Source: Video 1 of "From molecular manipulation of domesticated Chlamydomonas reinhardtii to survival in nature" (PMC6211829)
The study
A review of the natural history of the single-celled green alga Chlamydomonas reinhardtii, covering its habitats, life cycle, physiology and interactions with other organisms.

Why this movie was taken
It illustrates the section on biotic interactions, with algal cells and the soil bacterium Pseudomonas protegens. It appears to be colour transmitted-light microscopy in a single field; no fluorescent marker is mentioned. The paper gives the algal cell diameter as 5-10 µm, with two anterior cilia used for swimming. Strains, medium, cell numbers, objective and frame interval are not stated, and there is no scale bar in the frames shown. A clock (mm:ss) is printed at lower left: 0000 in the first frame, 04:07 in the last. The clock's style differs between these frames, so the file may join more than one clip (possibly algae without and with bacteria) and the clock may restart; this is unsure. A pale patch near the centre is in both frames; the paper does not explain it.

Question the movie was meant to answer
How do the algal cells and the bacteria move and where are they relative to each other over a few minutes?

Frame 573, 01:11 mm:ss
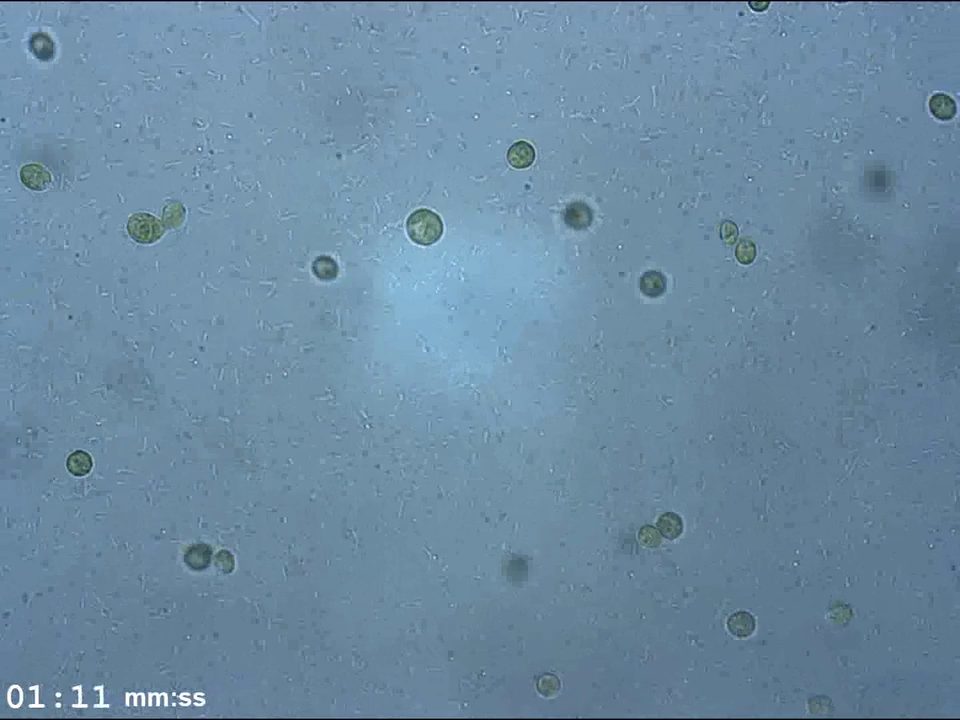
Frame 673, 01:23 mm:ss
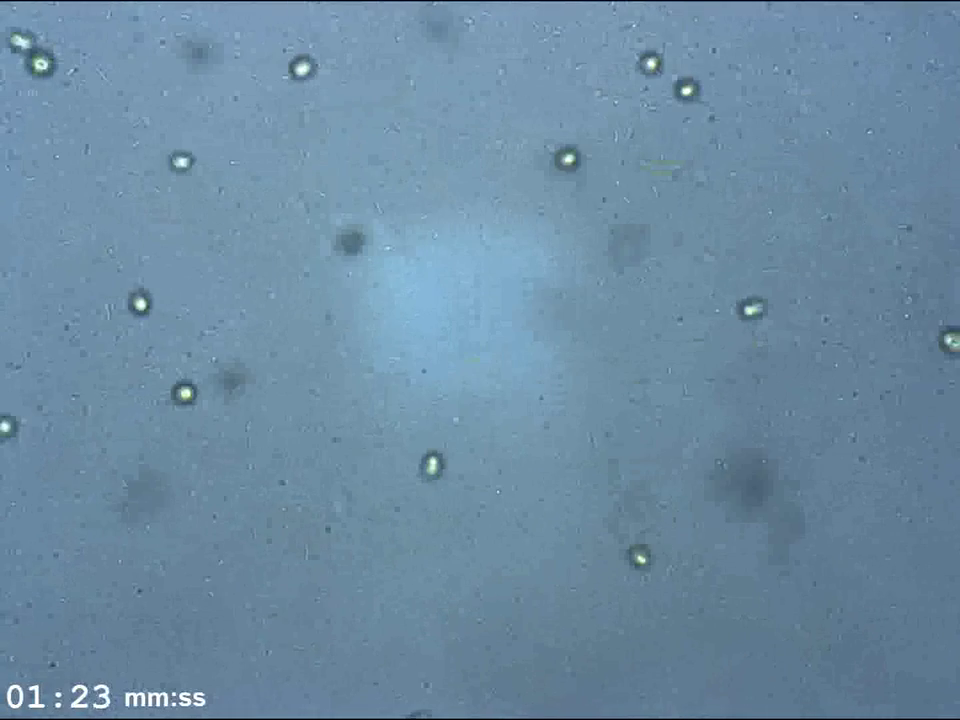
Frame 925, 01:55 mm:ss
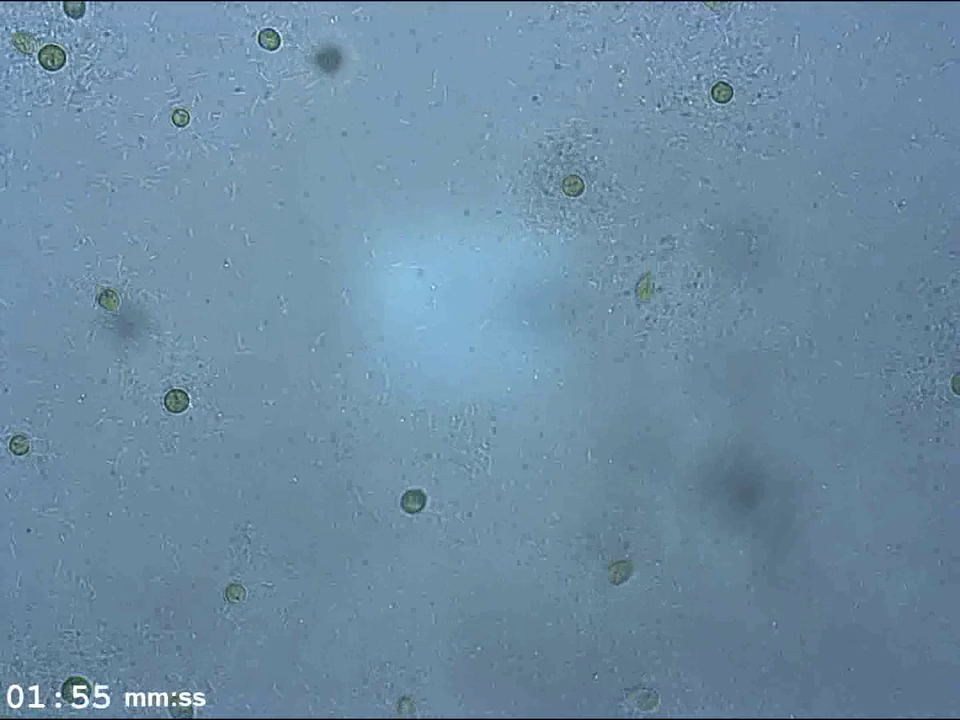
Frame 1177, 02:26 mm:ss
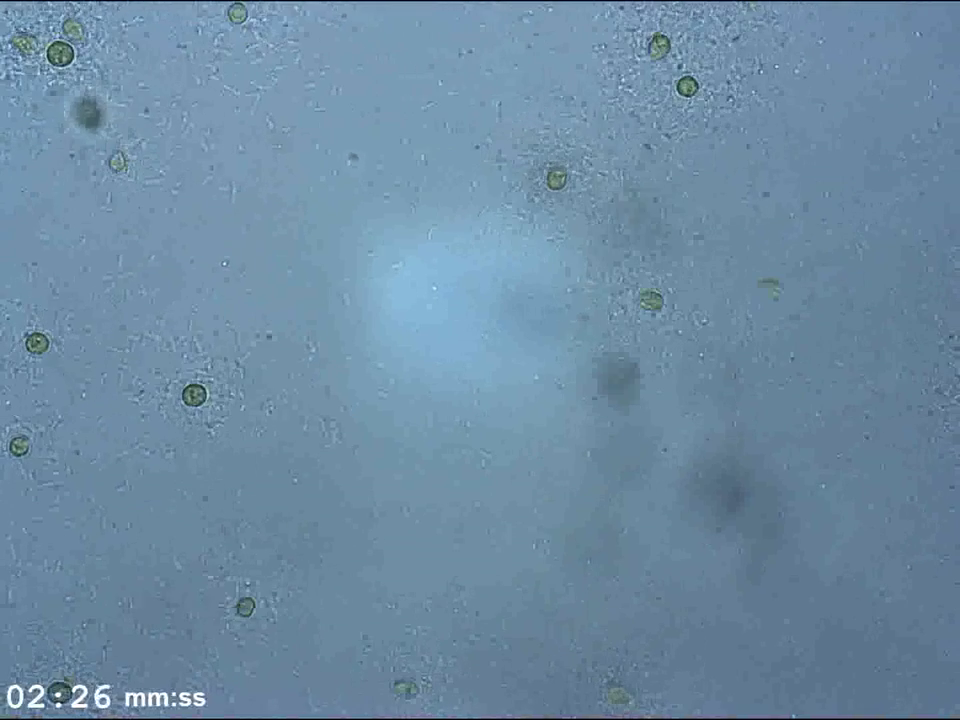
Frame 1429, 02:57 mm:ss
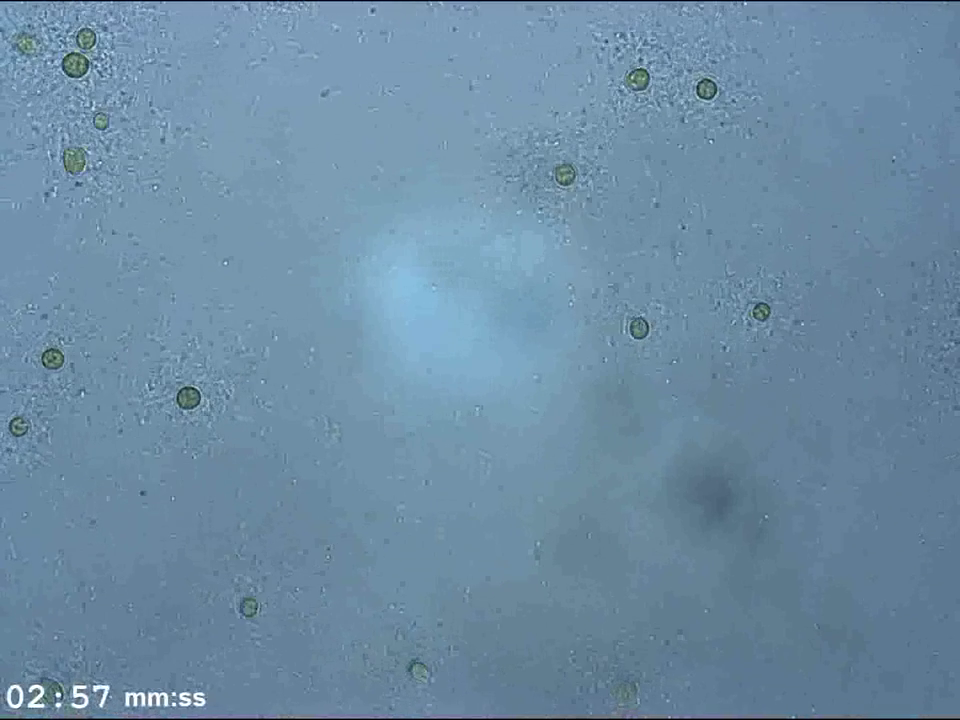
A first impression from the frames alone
Clouds resemble an Engelmann-type response: photosynthetic oxygen could be the attractant. Seen: rods were even at 01:06-01:11, but by about 01:34 they form loose halos several cell widths wide around green cells. The halos sit near algae without gripping them and strengthen until about 02:57. Known: aerotactic bacteria gather at illuminated algae because photosynthesis releases oxygen, and dense respiring bacteria under a coverslip use up oxygen. Inference: the delay before crowding could be the time needed for the liquid to become oxygen-poor, leaving lit algae as local oxygen sources. Organic exudates or material released with shed cilia would look the same. The background names no attractant.

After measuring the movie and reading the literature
Bacteria crowd around algae; oxygen lure untested
Soil bacteria that are first spread evenly later form loose, thickening clouds around nearly every green algal cell in view while the liquid between them empties; the authors already describe this crowding, and the movie contains no test of whether photosynthetic oxygen or another algal substance is the lure.

Pseudomonas protegens immobilises the green alga Chlamydomonas with secreted lipopeptides. Here bacteria are flooded in at a coverslip corner and then crowd around algae. Are the clouds real, and does photosynthetic oxygen draw them? The second question cannot be answered: light, oxygen and photosynthesis are never changed.

The clouds are real. At 01:10-01:12 only 1-2 of 16-18 algae had more bacteria nearby than alga-free places at the same height in the picture. At 02:57 it was 14 of 14, at a median of about twelve times background, and in another stage position 23 of 23 and 21 of 22; early on (01:38) it was 7 of 13. Density falls from about eleven to one per 1000 square pixels over three to four cell diameters, having been flat at 2.5-3 before. Between 01:38 and 02:57, in one position and similar focus, the near signal grew and the far signal fell, consistent with bacteria moving from the liquid to the cells. Density is highest beside the cell, so there is no gap. This is one preparation.

The reported delay is not secure. The slide was moved at about 01:22. The last frames before the move show no halos, the first frame after it already does, and the jump near 01:34 coincides with refocusing. The argument that oxygen first had to be used up therefore loses its main support.

What attracts the bacteria is untested. Wide, smooth clouds suggest a diffusible cue, but simple trapping at objects is not excluded: of two small pale bodies, one had a halo in 4 of 4 frames and the other in 1 of 4, though weaker than around nearby large green cells. Larger green cells had stronger halos in two later positions but not significantly in the position where the finding was made; any secreted attractant would do the same. Strength also declines down the picture. Oxygen is plausible: light-driven oxygen from this alga attracts Bacillus subtilis in a thin chamber (PMC11962504), echoing Engelmann. Exudates or leakage from injured algae predict the same picture. Updates are too slow to show whether distant bacteria stop swimming.

The crowding is what the authors meant to show: the review says the bacteria surround algal cells, and the original paper times it. That text lacks the words oxygen, chemotaxis and aerotaxis; the review's three figures show other things. My reading: attraction to an algal product is likely, oxygen about 30%. A light-off or DCMU test would decide.

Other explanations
1) Organic exudates or material from injured or deciliated algae: about 40%; predicts the same halos, and algae are already immobilised when surrounded (Aiyar 2017). Not separable here.
2) Trapping, settling or adhesion at any object: about 20%. The pale bodies do not exclude it: of two, body A exceeded the row-matched 95th percentile in 4 of 4 frames (4.3-5.5 against 2.9-3.5), body B in 1 of 4. Texture around them was weaker than around nearby large green cells (1.8-4.1 against 5.3-7.9), but some green cells were as weak (1.5-2.3), and the bodies are smaller and slightly green. Cloud width argues against adhesion.
3) Uneven delivery or flow: about 5% as sole cause; may give the top-bottom trend, not centring on cells (row-matched control).
4) Focus or compression: about 5% for the halos, but with the stage move it largely explains the apparent onset at 01:34.

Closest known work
Nearest: PMC5701020 (opened), apparently the original of this movie: same partners, timing and crowding. Left over: a radial and per-cell measurement, and the untested oxygen idea.
PMC11962504 (opened): B. subtilis with non-motile C. reinhardtii; light-driven oxygen draws bacteria into the lit region, and at about 5x10^8/ml many become non-motile. Same alga, thin chamber and proposed cue; differs in bacterium, lit-region rather than single-cell scale, and controlled light. It recounts Engelmann's experiments, the general precedent.
PMC7367214 (opened only by word search, no match; abstract): Aer receptors in P. chlororaphis.
PMC11009677 (opened): later work on the same pair; attraction terms matched only a reference.
PMC10974524 (opened): general phycosphere chemotaxis; no oxygen explanation for this pair in the passages read.

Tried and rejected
Onset timing as evidence for oxygen depletion: rejected, stage move and refocus. Loss of motility far from algae: not testable; new image content only about every 0.5-1 s and frame correlation dominated by static codec background. Pale bodies as a no-photosynthesis control: failed as a clean control, one of two has a halo. Halo against green area: significant in positions three and four, not in position two; shared by all secreted attractants. Neighbour number: 0.78 at frame 1429, but 0.38 (p 0.14) and 0.16 (p 0.48) elsewhere. A first per-cell run returned nothing and was rewritten.

